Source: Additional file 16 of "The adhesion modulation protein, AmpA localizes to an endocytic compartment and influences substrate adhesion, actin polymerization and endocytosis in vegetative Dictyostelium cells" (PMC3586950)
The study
The authors compare wild-type, ampA knockout and AmpA-overexpressing Dictyostelium discoideum amoebae during vegetative growth, and test what AmpA does in migration, substrate adhesion, the actin cytoskeleton and uptake of fluid.

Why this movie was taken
It is one of two movies of AmpA-overexpressing cells undergoing endocytosis; a separate movie shows wild-type cells. The live cells carry a plasmid for ABD-GFP, the actin-binding domain of ABD120 fused to GFP (green, marks polymerised F-actin). They sat overnight in growth medium in chambered coverslips and were imaged on a confocal microscope. Single panel, 13 frames, played at 2 frames per second; parts of neighbouring cells are also in view. No clock is printed. The related figure legend gives one image every 20 s for 5 min, but the methods give 5–10 s for live time courses, so the interval is unsure. Scale bar 10 µm.

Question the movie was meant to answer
How do the cell outline and the F-actin marker behave over time, and where, while these cells take up medium?

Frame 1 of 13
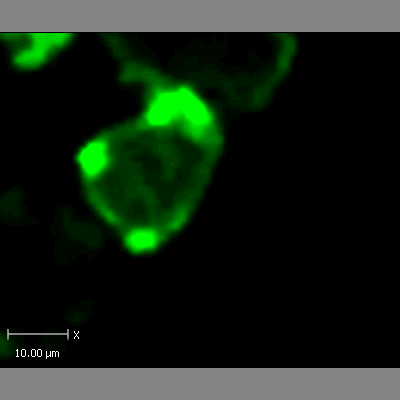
This Dictyostelium amoeba feeds in liquid medium mainly by macropinocytosis. From other work, a patch of Ras and PIP3 signalling in the membrane is ringed by Arp2/3-driven actin growth, which raises a cup that closes over fluid. The new vesicle then sheds its actin coat, typically within a minute or so. The same actin pool also builds pseudopods and maintains the contractile cortex, so F-actin-rich sites compete for material. The cell overproduces AmpA, a secreted protein that influences adhesion and migration, and the experiment asks where and how its actin and outline rearrange during uptake.

At this moment the cell has concentrated its F-actin at three separate sites. ABD-GFP marks a thick arch at the end touching a neighbour, a compact patch on one flank and another at the opposite tip, joined by a much thinner cortex. The arch could be a feeding cup or ruffle cut obliquely, a pseudopod, or actin gathered at the cell contact; one frame cannot decide. Its concavity faces the cytoplasm, so it does not yet show an open mouth. The dim interior has darker areas, probably vesicles or nuclei, but none has a clear actin coat. The brightest patches are saturated, hiding differences in filament density within them.

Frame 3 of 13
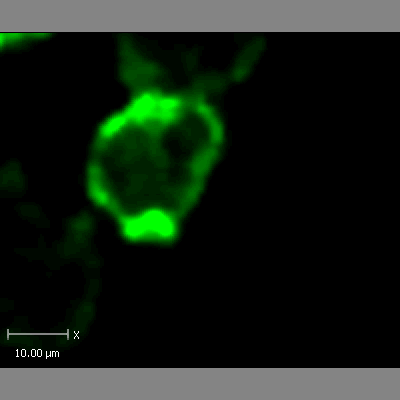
The cell is shifting its actin assembly away from the neighbour contact and toward its free tip, where a feeding cup is probably starting. The tip patch widens over both intervals, from roughly 5 to 9 µm, and bends inward, so its concave side now faces the medium, as expected if Arp2/3-driven growth is raising a rim around a patch of membrane. Dim signal still spans the hollow and the outer edge is nearly flat, so a blunt pseudopod or an obliquely cut ruffle remains possible.

Meanwhile the flank patch shrinks to thin cortex within one frame, and the contact arch first compacts, then splits into smaller, weaker pieces. Filaments there are probably being disassembled, freeing actin for the tip and for parts of the cortex that now label more strongly, although movement out of the focal plane could contribute. A rounded dark area beneath the shoulder near the contact may be a vesicle, but no complete actin coat marks it as newly internalised.

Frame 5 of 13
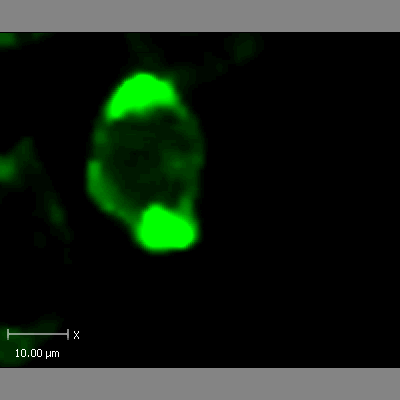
The cell now builds F-actin at both ends, so the earlier shift away from the neighbour contact was only temporary. The pieces there first consolidate into a dense bar on one shoulder, and the margin moves about 3 µm outward as they do so. By the next frame the bar has thickened into a cap without advancing further. The body meanwhile lengthens from roughly 25 to 30 µm and narrows. The cortex loses label mainly along the flank opposite the bar, to less than half near the shoulder, while the lower part of the bar's own flank stays strongly labelled. This suggests a protrusion, perhaps a pseudopod or ruffle, and the ends may be drawing actin from the depleted flank.

At the free tip, the cup-like arch first deepens, strengthening the feeding-cup reading, and then its hollow fills completely with ABD-GFP within one frame. The cup may be closing or collapsing, or the focal plane may now cut its actin-rich wall; fading of the neighbour makes a focal shift plausible. Saturation could conceal a small lumen, so uptake is not shown. The possible vesicle near the shoulder is no longer distinct.

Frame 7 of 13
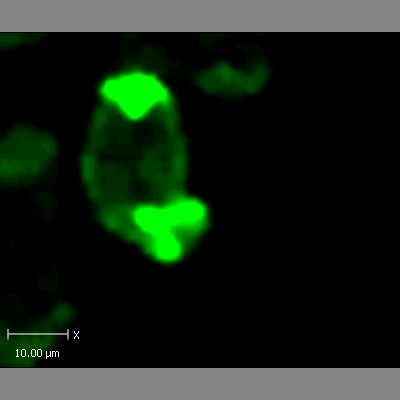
The cell keeps both ends as F-actin assembly sites but remodels them differently. At the free tip, the solid mass first spreads sideways, then resolves into three dense branches around dimmer pockets as the tip bulges about 2 µm farther out. Some branches run inward from the margin, as the folded walls of a feeding cup or neighbouring ruffles would. The pockets still carry signal, so they could be thin cup wall or cytoplasm rather than trapped medium. No coated vesicle follows the earlier filling, so that moment is not supported as a completed closure.

At the contact end, the cap stops advancing and instead sends a tongue of F-actin into the cytoplasm, which persists and broadens into a wedge. That weakens the pseudopod reading and probably favours an infolding cup or ruffle, though saturation would hide a narrow lumen. The stronger flank patch fades to more even cortex, perhaps releasing actin to the ends. Dark areas inside still lack actin coats.

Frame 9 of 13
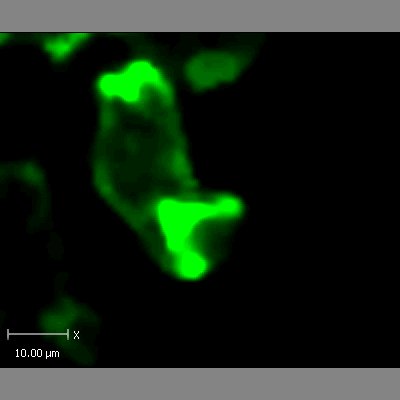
The cell is now probably raising a large, open feeding cup at its free tip. The three branches there reorganise into two diverging arms joined by a dense base, and their ends move from about 9 to 12 µm apart within one frame. The side arm then grows faster, lengthening and thinning like a cup wall or ruffle, while the base thickens into a wedge. The other arm keeps a dense bead at its tip, joined by weaker signal, so its filaments have been remodelled or partly leave the focal plane. Dim ABD-GFP still spans the hollow and could be thin wall or cytoplasm. The lips have not met, and no coated vesicle is seen.

At the contact end, the cap advances about 2 µm, then its inward tongue shrinks and its inner edge becomes notched. My earlier preference for infolding there now looks weaker; it could be a protruding ruffle. With both ends extending, the body stretches from roughly 32 to 37 µm and narrows.

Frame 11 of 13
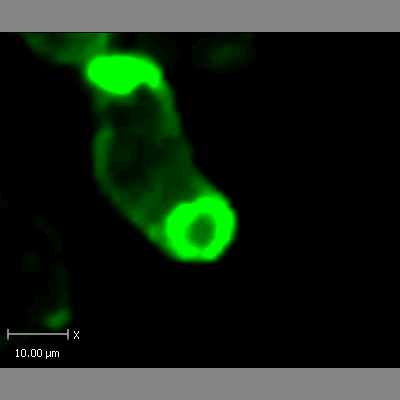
The cell draws its feeding cup into a complete ring, perhaps on the way to closing it around medium. Within one frame the two diverging arms become joined across their open side, as dense F-actin at this tip reaches its largest area so far. The ring then tightens from about 14 to 11.5 µm wide while its centre stays at about 4 by 5.5 µm, and the tip margin draws in by about 3 µm. Actin is probably being trimmed from the outside of the wall as the lips gather, although a focal shift could do the same.

The ring is the strongest evidence so far for a cup, but its centre is about three times brighter than the cytoplasm and far from the darkness of the medium. The section therefore probably includes actin of the cup's floor or overlying wall; in other Dictyostelium cells the F-actin scaffold runs from lip to base (PMC7614961). A sealed, fluid-filled vesicle is not shown. A thin seam remains at the outer margin.

The contact end first thins its cap to a two-humped band. As a second neighbour, rich in F-actin and distinct from the original one, arrives against it, the band becomes a solid mass about half as large again. The new contact could have prompted this, but one coincidence cannot show it. Nearby flank cortex loses label.

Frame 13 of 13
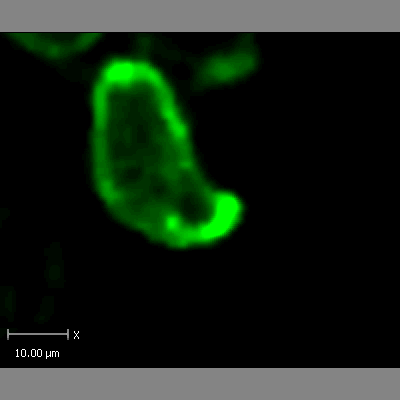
The cell dismantles the actin ring from its cytoplasmic side, which would fit coat removal after uptake but equally a cup that opened or collapsed. The ring opens inward within one frame, leaving a V of F-actin at the free tip. By the next, the inner arm has shrunk to a small spot and only an outer crescent stays dense. A round area about 4–5 µm across, as dark as the medium and without an actin coat, appears about 8 µm inward of where the ring's centre had been. In the next frame a less dark area lies about 4 µm nearer the tip, against the crescent. A new macropinosome would have had to lose its coat and jump inward between frames, then move back. The two dark areas may instead be different structures: the first an older vacuole, and the second what remains of the hollow inside the V. No fluid tracer decides this.

The contact end changes later: its cap shrinks only partly for one frame, then falls to a small patch as the second neighbour withdraws, while the original neighbour's faint outline stays beside the cell. The cortex now labels strongly along both flanks, most of all near that end, and the cell shortens from about 38 to 35 µm. Actin freed from the ends probably re-enters the cortex, though a focal shift may contribute.

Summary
Dictyostelium drinks by building an F-actin-rimmed cup that closes around medium and, from other work, soon sheds its coat (PMC7614961). Times below assume 20 s per frame; at 5–10 s they would be two to four times shorter.

At 0 s (frame 1), this AmpA-overexpressing cell concentrates ABD-GFP at the neighbour-contact end, one flank and the free tip. The flank patch vanishes by 20 s, while the tip builds an arch that fills at 80 s without leaving a coated vesicle. The tip then forms three branches (120 s) and diverging arms (140–160 s), which join into a complete ring by 180 s (frame 10) that tightens by 200 s, probably a cup. By 220 s the ring has opened inward, and by 240 s an outer crescent remains beside a dark, vacuole-like area. The other end keeps remodelling a dense cap, which grows again when a second neighbour arrives (200 s) and collapses to a small patch at 240 s as that neighbour withdraws and flank cortex strengthens. The cell stretches from about 25 to 38 µm, then shortens to 35 µm. By their own scale bars, the cell in the other overexpressor movie is only about 15–21 µm long and the wild-type cell about 17–24 µm, so absolute sizes here deserve caution.

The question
The movie answers this partly. It shows clearly where F-actin and outline change: mainly at the two ends, while the flanks mostly stay thinly labelled until the final frame. The free tip bulges and branches (frame 7), opens into two arms (frames 8–9), forms a ring (frames 10–11), draws in, and loses its inner actin (frames 12–13). The contact end bulges (frame 4), thickens (frame 5) and later loses its cap (frame 13).

Uptake itself is not demonstrated. The ring's centre is about three times brighter than the cytoplasm, so the plane probably includes cup floor or wall rather than a clean fluid-filled lumen. No fluid tracer marks its contents, and the dark area cannot be traced from it: in frame 12 it lies about 8 µm away. A ring also forms in the separate wild-type movie, with a centre as dim as the cytoplasm; one cell of each cannot attribute any difference to AmpA.

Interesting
First, the ring loses actin on its cytoplasmic side while an outer crescent persists (frames 11–13). A vesicle's coat may disassemble before the cortex at the closure site, a cup may have collapsed, or the crescent may be a new ruffle. Confidence is moderate for the asymmetry and low for the cause. Fast 3D imaging with a fluid dextran, a PIP3 reporter and a coronin marker would test it.

Second, the tip appears to make an unproductive attempt (frames 3–5) before the ring forms at the same end. A lasting signalling patch could reseed cups there; in other cells, basal closure leaves a PIP3 domain that yields further macropinosomes (PMC7614961). Confidence is low, because one plane may miss closure. Volume imaging of active Ras alongside F-actin would test it.

Third, flank cortex brightens as the end structures shrink (frame 13), suggesting a shared actin pool. Against this, the tip's largest gain (frames 9–10) brings no clear overall loss from the flanks, and the withdrawing neighbour could itself change the contact end. Confidence is low, since focus may shift and the ends are saturated. Whole-cell 3D quantification, with photoactivatable actin at the ring and Arp2/3 inhibition, would test it.

